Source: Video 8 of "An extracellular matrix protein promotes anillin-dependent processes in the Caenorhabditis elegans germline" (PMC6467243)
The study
The authors image the gonads of living, anaesthetised young adult C. elegans hermaphrodites by confocal microscopy. They deplete the secreted matrix protein Hemicentin (HIM-4) by feeding RNAi or use a him-4 mutant, and study the rachis (the shared core of the syncytial germline) and dividing germ cells.

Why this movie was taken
It is one of a set of FRAP (fluorescence recovery after photobleaching) experiments on different rachis proteins, with and without HIM-4. This worm is him-4(RNAi) and expresses NMY-2::GFP, which marks non-muscle myosin II. A region of the rachis is bleached with a laser and single-plane spinning disk images follow; the methods describe two frames before bleaching. Left: GFP fluorescence, bright on black. Right: apparently the same image in inverted grayscale. The printed clock runs from 0 to 306 s over 103 frames, about 3 s apart (the methods say 20 s). The text places the experiment in the mitotic zone, a figure legend in the pachytene zone. No scale is given.

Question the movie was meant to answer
How does NMY-2::GFP signal in the bleached region behave over time when HIM-4 is depleted?

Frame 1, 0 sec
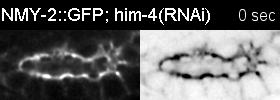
The C. elegans germline is a syncytium: germ cells sit around a shared cytoplasmic core, the rachis, and each stays open to it through a bridge. An actomyosin cortex lines the rachis and rims these openings. In other work this lining is under myosin-dependent tension; its contraction tends to narrow the openings and pulls germ-cell membranes toward the core, and a balance with membrane tension sets how wide the bridges stay (PMC6224597). NMY-2::GFP reports where myosin II sits in that cortex.

Here myosin II is concentrated in a nearly continuous lining around an elongated, dimmer core, closed at one end in this plane. Thick, bright stretches alternate with thin ones along scalloped walls, probably where the plane cuts bridge rims and the cortex between them. Fainter myosin lines run outward along partitions between germ cells, whose interiors are dark. At the far end, and at a fuzzy patch midway along one wall, the lining breaks into short branches, perhaps where it tilts through the plane. So myosin still assembles on the rachis in this HIM-4-depleted worm, though one frame without a control cannot show whether its amount is normal.

No bleached gap is obvious, which fits a pre-bleach frame. Bleaching will ask whether myosin here is replaced, by exchange with the cytoplasm or movement along the cortex, or stays put.

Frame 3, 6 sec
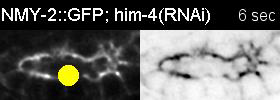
The laser has switched off GFP on myosin II along one stretch of the rachis wall, without evidently removing the myosin or breaking the cortex. The lining keeps the same thick and thin stretches through 3 s, so its pattern is stable over that short time. By 6 s, the arched segment under the marker disc has nearly vanished in the unmasked inverted view, leaving only faint traces. The flanking ends have not sprung apart, as a tense cortex would probably do if cut, so bleached NMY-2 most likely still sits there, unseen.

The thick patch on one flank is partly dimmed, and the opposite wall and nearby core are also somewhat fainter. Spread of the laser light probably explains much of this, and some bleached cytoplasmic myosin may have diffused away. Any return of signal must therefore be judged against this wider loss. Visible myosin remains on both flanks as a possible source, alongside the cytoplasm.

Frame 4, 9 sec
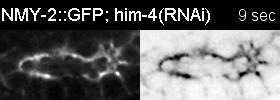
Almost none of the bleached myosin II has been replaced 3 s on. With the marker disc gone, the target stretch of rachis wall shows only a weak arch and a fainter spot between two bright flanks. The inverted view already held similar traces at 6 s, so the arch is more likely NMY-2::GFP that escaped bleaching than early recovery, though a small fast return cannot be excluded.

The arch follows the wall's former course and the flanks have neither drawn back nor crept inward, which supports the earlier reading that the cortex is intact and still holds unseen, bleached myosin. Freely diffusing molecules would probably mix across such a small region within seconds. The lasting gap therefore suggests that most myosin here is bound, presumably as filaments on cortical actin, and that refilling must wait for filament turnover or movement along the cortex. Myosin elsewhere on the lining keeps its pattern.

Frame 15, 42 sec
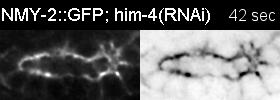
Fluorescent myosin II is beginning to refill the bleached stretch, but slowly. The arch along the rachis wall changes little up to about 24 s. From roughly 30-36 s it reads as a thin, more continuous line joining the two flanks, still far weaker than either by 42 s. This gain is small, but it outlasts neighbouring frames, so some unbleached NMY-2 has probably joined cortical filaments there.

The signal strengthens faintly along the arch rather than advancing as a bright front from the flanks. That favours exchange with the cytoplasm over sliding along the cortex, though it cannot exclude sliding. The slow pace supports the earlier view that most myosin here is bound.

Between 36 and 42 s the thick flank resolves into separate foci, while the fuzzy patch on the opposite wall also changes. Myosin may be clustering, but such simultaneous changes could equally reflect a slight shift of the focal plane, which could also sharpen the arch.

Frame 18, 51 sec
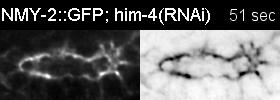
Myosin II in the bleached stretch makes no clear further gain over these 9 s. The arch still follows the wall as a thin, faint line, far weaker than the flanks, and its slight variations are no larger than those between neighbouring frames. Replacement therefore remains slow, consistent with most NMY-2 being held in cortical filaments that turn over gradually. No bright front enters from either flank, so there is still no sign of myosin sliding in along the cortex.

The foci on the thick flank merge back into a continuous band by 45 s. At 48 s the closed end of the rachis shifts slightly and its lining looks patchier, then both largely return by 51 s. This reversal makes a small movement of the gonad or focal plane more likely than the myosin clustering suggested at 42 s. It also means that the faint early refilling seen then needs confirmation from a longer trend.

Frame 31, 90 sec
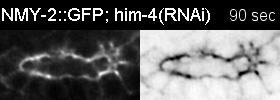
Myosin II is returning to the bleached stretch, slowly but steadily. The arch along the rachis wall strengthens little by little from 51 to 90 s, until it reads as a nearly unbroken line linking the two flanks, though still much weaker than either. About a seventh of the signal lost to the laser is back by 90 s. No abrupt step accompanies this and the opposite wall keeps its brightness, so a focal shift is an unlikely cause and real replacement of bleached NMY-2 by fluorescent molecules is the better reading.

The gain appears along the whole arch, including its middle, and no bright front enters from the flanks. That favours exchange with cytoplasmic NMY-2, although sliding over short distances cannot be excluded. The thick flank loses some brightness over the same time, also gradually, which may be local rearrangement or slow tilt.

The unbleached wall opposite keeps its foci and bends in place, so the cortex is not visibly flowing or contracting yet.

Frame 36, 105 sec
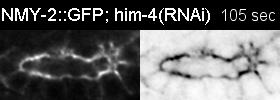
Replacement of myosin II in the bleached stretch is real but slow: the thin line along the rachis wall holds the level it had reached by 90 s, with no gain over these 15 s that stands out from the variation between frames. It still links the two flanks almost without a break and remains much weaker than their brightest parts. A slow, steady rise that holds over several frames is hard to explain by flicker or a passing focal change, so fluorescent NMY-2 has probably joined cortical filaments here.

Neither flank sends a bright front inward, and the foci and bends on the unbleached wall stay in place, so the cortex shows no flow that could carry myosin in. Gradual exchange with cytoplasmic NMY-2 still fits best. The fuzzy patch on the opposite wall is looser, with a fainter link to the neighbouring lining; this could be local myosin rearrangement or a slight tilt of the cortex there.

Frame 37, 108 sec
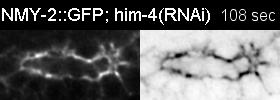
Myosin II in the bleached stretch shows no further gain. The thin line along the rachis wall, nearly unbroken at 105 s, is now fainter and interrupted near its middle. A real loss of newly bound NMY-2 within 3 s is unlikely given the slow exchange so far, and the lining around the closed end changes in the same step. There the curved tip fades, the thick flank breaks into separate foci, the opposite wall thins to one strong focus, and a short branch appears outside it.

The strongest foci stay roughly in place and the closed end does not draw back, so neither rupture nor large-scale contraction explains this. Local myosin clustering is possible, but a slight tilt of the gonad through the focal plane is more likely, since the far-end branches change less. The drop in the arch belongs to this one joint step, so it does not count against the slow, steady refilling built up through 105 s; it only shows that single frames can mislead.

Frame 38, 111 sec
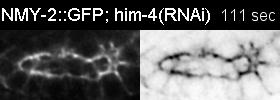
The myosin II lining reassembles its earlier outline within 3 s, too fast for much exchange given the slow refilling so far, so the break-up at 108 s was most likely tissue moving through the focal plane. The curved tip is strong again, the foci on the thick flank rejoin into a band, and the opposite wall regains a continuous line near the closed end. This weakens local clustering as an explanation.

In the bleached stretch, the thin NMY-2 line is again more continuous, though still weaker than the thick flank. Its return along with the rest of the lining supports the view that its apparent loss was focus-dependent; it does not show new recruitment.

A faint myosin line now crosses the core from a short spur to the thick flank, enclosing a small rounded space at the closed end. The far end also shows a clearer ring. These may be rims of germ-cell openings or folds of the lining cut at this level; new assembly in 3 s is less likely.

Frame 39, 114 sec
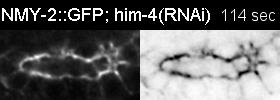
The faint myosin II line that crossed the core near the closed end has almost gone after 3 s, leaving only a stub of the spur, and the core is open again along most of its length. Disassembly of a real myosin bridge this fast is unlikely given the slow exchange so far. It was more probably a fold of lining or bridge rim grazed by the focal plane, as the note at 111 s suggested. The far-end ring also fades slightly on the side away from the core, and the fuzzy patch on the opposite wall loosens, which fits another slight tilt.

Both walls near the closed end keep their foci in place, so the cortex shows no clear contraction or flow. In the bleached stretch, NMY-2 still forms a thin arch no stronger overall than at 111 s. Its weakest point lies between the arch and the far-end flank, while the part beside the thick flank is somewhat stronger. Bleaching was also shallower next to the thick flank, so this difference does not by itself show myosin spreading in, and replacement remains slow and incomplete.

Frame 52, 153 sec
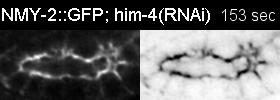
Myosin II in the bleached stretch makes a small further gain over these 39 s. The arch strengthens slowly rather than in any one step, so that about a fifth of the signal lost to the laser is back. A focus also grows at the foot of the arch nearest the thick flank, where the wall was bleached almost as deeply as elsewhere, so fluorescent NMY-2 seems to join filaments there faster than along the rest.

The outline of the lining is steady. The opposite wall keeps its bends, the far-end branches stay as separate spurs, and the core keeps its width. The lining at the far end, with the inner tip of its flank, creeps very slightly toward the closed end, by about 1% of the visible rachis length. Slow cortical contraction is possible, but so is gradual tilt. No bright front enters the arch. Most NMY-2 here is therefore probably held in slowly exchanging cortical filaments; whether HIM-4 loss contributes to that slowness needs the control.

The lining between the curved tip and the thick flank thins gradually, and the outer part of one far-end partition fades, perhaps by tilting out of the plane; its inner part remains.

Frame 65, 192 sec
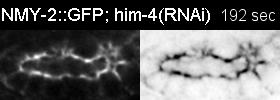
Myosin II is still being replaced slowly in the bleached stretch, and the gain is patchy. The arch as a whole strengthens a little, while two spots gain more: the foot of the arch beside the thick flank, and the inner end of the far-end flank, which the laser had only partly bleached. Between them lies the faintest stretch, just short of the far-end flank. Fluorescent myosin may be joining filaments at preferred sites, perhaps bridge rims.

The focus on the far-end side stands out from about 165 s and then stays almost in place. It did not form inside the arch: it is the flank's own end, which has crept toward the bleached stretch by roughly a sixth of the bleached spot's width since the bleach and brightened. Part of this matches the slow creep of the whole far-end lining, so it is not a myosin front, but some short-range movement along the cortex may supply the edges.

A brief wobble at 165 s reverses by the next frames. More gradually, the thick flank resolves into two foci as the lining between them weakens, and the wall around the closed end thins. The far-end ring stays closed and the core keeps its width.

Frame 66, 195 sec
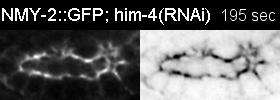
Myosin II shows no clear change in the bleached stretch over these 3 s. NMY-2::GFP still traces the thin, patchy arch, the stronger foci at its two ends stay in place, and the arch remains weaker than the thick flank. The foci have therefore lasted through another frame, which fits myosin held at fixed cortical sites, but they gain nothing that would count as further recovery.

At the far end, the radiating myosin branches and the partitions between germ cells keep their number, arrangement and strength. The closed end stays thin and broken into foci, as at 192 s, with no narrowing or retraction of the rachis, so there is still no sign of contraction or flow bringing myosin in. This quiet step is what slow exchange predicts.

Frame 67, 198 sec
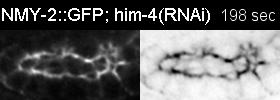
Myosin II outlines the rachis differently after 3 s, most likely because the gonad has tilted through the focal plane again rather than because the cortex has remodelled. Faint NMY-2 strands and haze now cross the core near the closed end and enclose dim rounded spaces, while the ring at the far end looks more complete. As with the transient line at 111 s, these could be bridge rims or folds of the lining grazed by the plane; new assembly this fast is less likely, given the slow exchange so far.

On the thick flank, two separate foci become one strong focus with a weaker tail, and the gap beside the fuzzy patch on the opposite wall partly fills. Myosin could be rearranging locally, but such joint changes favour tilt. In the bleached stretch, NMY-2 remains a thin, uneven arch with no gain that can be separated from this shift. The rachis keeps its length and width, so there is still no sign of contraction.

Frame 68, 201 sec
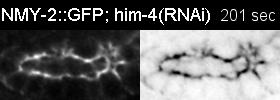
Myosin II largely returns to its earlier outline within 3 s, which supports reading the 198 s change as a brief tilt through the focal plane, not cortical remodelling. The NMY-2 strands and haze that crossed the core near the closed end have mostly cleared, leaving a more open core. The thick flank again shows two strong foci in place of one focus with a weaker tail, and the gap beside the fuzzy patch on the opposite wall reopens. Myosin filaments that exchange as slowly as these seem to would hardly assemble and dissolve so fast, so the strands were probably grazed bridge rims or folds of lining.

In the bleached stretch, NMY-2 remains a thin, uneven arch, if anything slightly more interrupted, with no added recovery. The second flank focus reappears at its former site rather than advancing into the arch, and the rachis neither narrows nor shortens, so delivery by flow or contraction still lacks support.

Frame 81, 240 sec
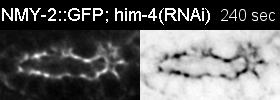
Myosin II in the bleached stretch gains a little more signal over these 39 s. NMY-2::GFP still traces a thin, uneven arch, and the gain is largest at fixed foci: the foot of the arch beside the thick flank and the inner end of the far-end flank. The faintest part, between the arch and the far-end flank, hardly fills. Nearly four minutes after bleaching, a little over a quarter of the lost signal is back in the arch, which supports slow, incomplete exchange. Whether HIM-4 loss affects that rate still needs the control.

Along the thick flank, myosin reads increasingly as a row of separate foci. These brightened as the lining between them weakened over the previous minutes, without travelling into the arch, so slow local clustering is plausible. The curved tip is interrupted by 240 s, having thinned progressively rather than flickered, and the far-end branches soften in place, so gradual tilt may contribute too. The opposite wall keeps most of its brightness, so imaging has bleached little. The rachis keeps its width, and any shortening over this interval is too small to separate from drift.

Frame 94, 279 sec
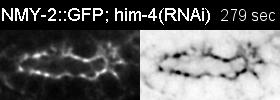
Myosin II in the bleached stretch rises only slightly over these 39 s. NMY-2::GFP still follows the same thin arch, which gains a few per cent, while the focus at the far-end edge stays in place and brightens more. More than four and a half minutes after bleaching the deficit is still plain, most of all between the arch and the far-end flank. Most of the myosin originally bleached therefore probably remains, held in slowly exchanging filaments. The opposite wall has dimmed only slightly since the bleach, so imaging bleach hides little of the gain.

The thick flank keeps its row of foci, which neither merge, travel nor clearly strengthen, so the clustering considered at 240 s has levelled off. The opposite wall keeps its bends, and the loose myosin patches and branches at the far end only soften or sharpen in place. The far-end lining moves by under 1% of the rachis length toward the closed end, too little to show contraction apart from tilt. The arrangement is stable while its molecules turn over slowly.

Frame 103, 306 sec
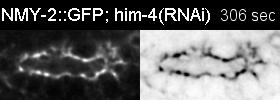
Myosin II in the bleached stretch ends the movie incompletely replaced, about five minutes after bleaching. NMY-2::GFP follows the same thin arch along the rachis wall and stays well below the thick flank. Some of this signal survived the bleach, but roughly a third of what the laser removed has come back, and the slow rise has not clearly levelled off. Both ends of the bleached stretch are stronger than its middle, and the faintest point still lies just short of the far-end flank. NMY-2 thus seems held in cortical filaments that exchange slowly, with the exact fraction uncertain in one focal plane.

The foci on the thick flank and the opposite wall keep their places over this last interval. Since the bleach, however, the far-end lining has crept toward the closed end by about 3% of the visible rachis length while the neighbouring germ cells moved less. This may be slight cortical contraction or tilt; it is too small to have refilled the arch. The far-end lining beside the branches becomes fainter and patchier by 306 s, probably through tilt.

The HIM-4-depleted cortex therefore keeps a largely stable myosin arrangement; whether its turnover is abnormal needs the control.

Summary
Germ cells share a cytoplasmic core, the rachis, lined by an actomyosin cortex that in other work is under tension and tends to narrow the cell openings, balanced by membrane tension (PMC6224597). At 0-3 s, NMY-2 forms thick and thin stretches along this lining in the HIM-4-depleted worm. By 6 s, bleaching cuts the signal of one stretch of wall to about a fifth without visible recoil, so the cortex is probably intact and holds unseen myosin. A weak arch remains at 9 s and then strengthens gradually to 306 s, without a lasting step. Gains are largest at two edge sites: a foot of the arch beside the thick flank, and the partly bleached end of the far-end flank, which also creeps slightly inward until about 165 s. No bright front crosses the arch, so exchange with cytoplasmic myosin is likelier than sliding for its middle, while short-range movement may help at the edges. Abrupt changes at 42-51 s, 108-114 s and 198-201 s largely reverse, so they were probably focal shifts. The far-end lining drifts about 3% of the visible rachis length toward the closed end, from slight contraction or tilt.

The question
NMY-2::GFP in the bleached stretch recovers slowly and only partly over about five minutes. Of the signal lost under the laser, about 5% is back at 45 s, 14% at 90 s, 20% at 150 s, 25% at 200 s and roughly a third at 300 s. The curve has no clear plateau, so it gives no reliable half-time or mobile fraction, and a single plane and display-scaled intensities limit precision. In the study's own NMY-2::GFP movie without HIM-4 depletion, the same measure gives 4%, 9%, 18%, 22% and 29% at those times. These two worms therefore show no obvious difference in myosin turnover, though one worm each cannot exclude a modest effect. Slow, partial recovery also fits published rachis NMY-2::mKate FRAP in worms without HIM-4 depletion (half-time 104 ± 48 s, about half mobile; PMC6224597).

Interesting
1. Returning myosin is patchy, strongest at the edges of the bleached stretch and weakest just short of the far-end flank. Bridge rims may recruit NMY-2 preferentially, or edges may gain from short-range movement along the cortex. Confidence is moderate for the pattern and low for the cause; FRAP with a second-colour rim marker, in z-stacks and with different spot sizes, would test it.

2. The thick flank, a near-continuous band at 0 s, becomes a row of foci by about 216 s: the peaks hold or brighten as the lining between them weakens. An unbleached stretch beside the bleach in the control movie does the same, so this is probably not specific to HIM-4 loss. Myosin may be clustering, perhaps in response to illumination or anaesthesia, or the gonad may be tilting. Confidence is moderate that it happens and low on why. Mock-bleached gonads imaged in stacks with an actin marker would separate these.

3. Myosin-bearing spurs radiate from the far end throughout, while the opposite wall's fuzzy patch is more open at 306 s. The spurs could be germ-cell partitions converging where the rachis narrows or leaves the plane, and the patch a local weakness in the lining. I am moderately sure the spurs are real and unsure about the weakness. Three-dimensional imaging with a membrane marker, plus laser cuts to compare recoil, in control and him-4 worms would help.

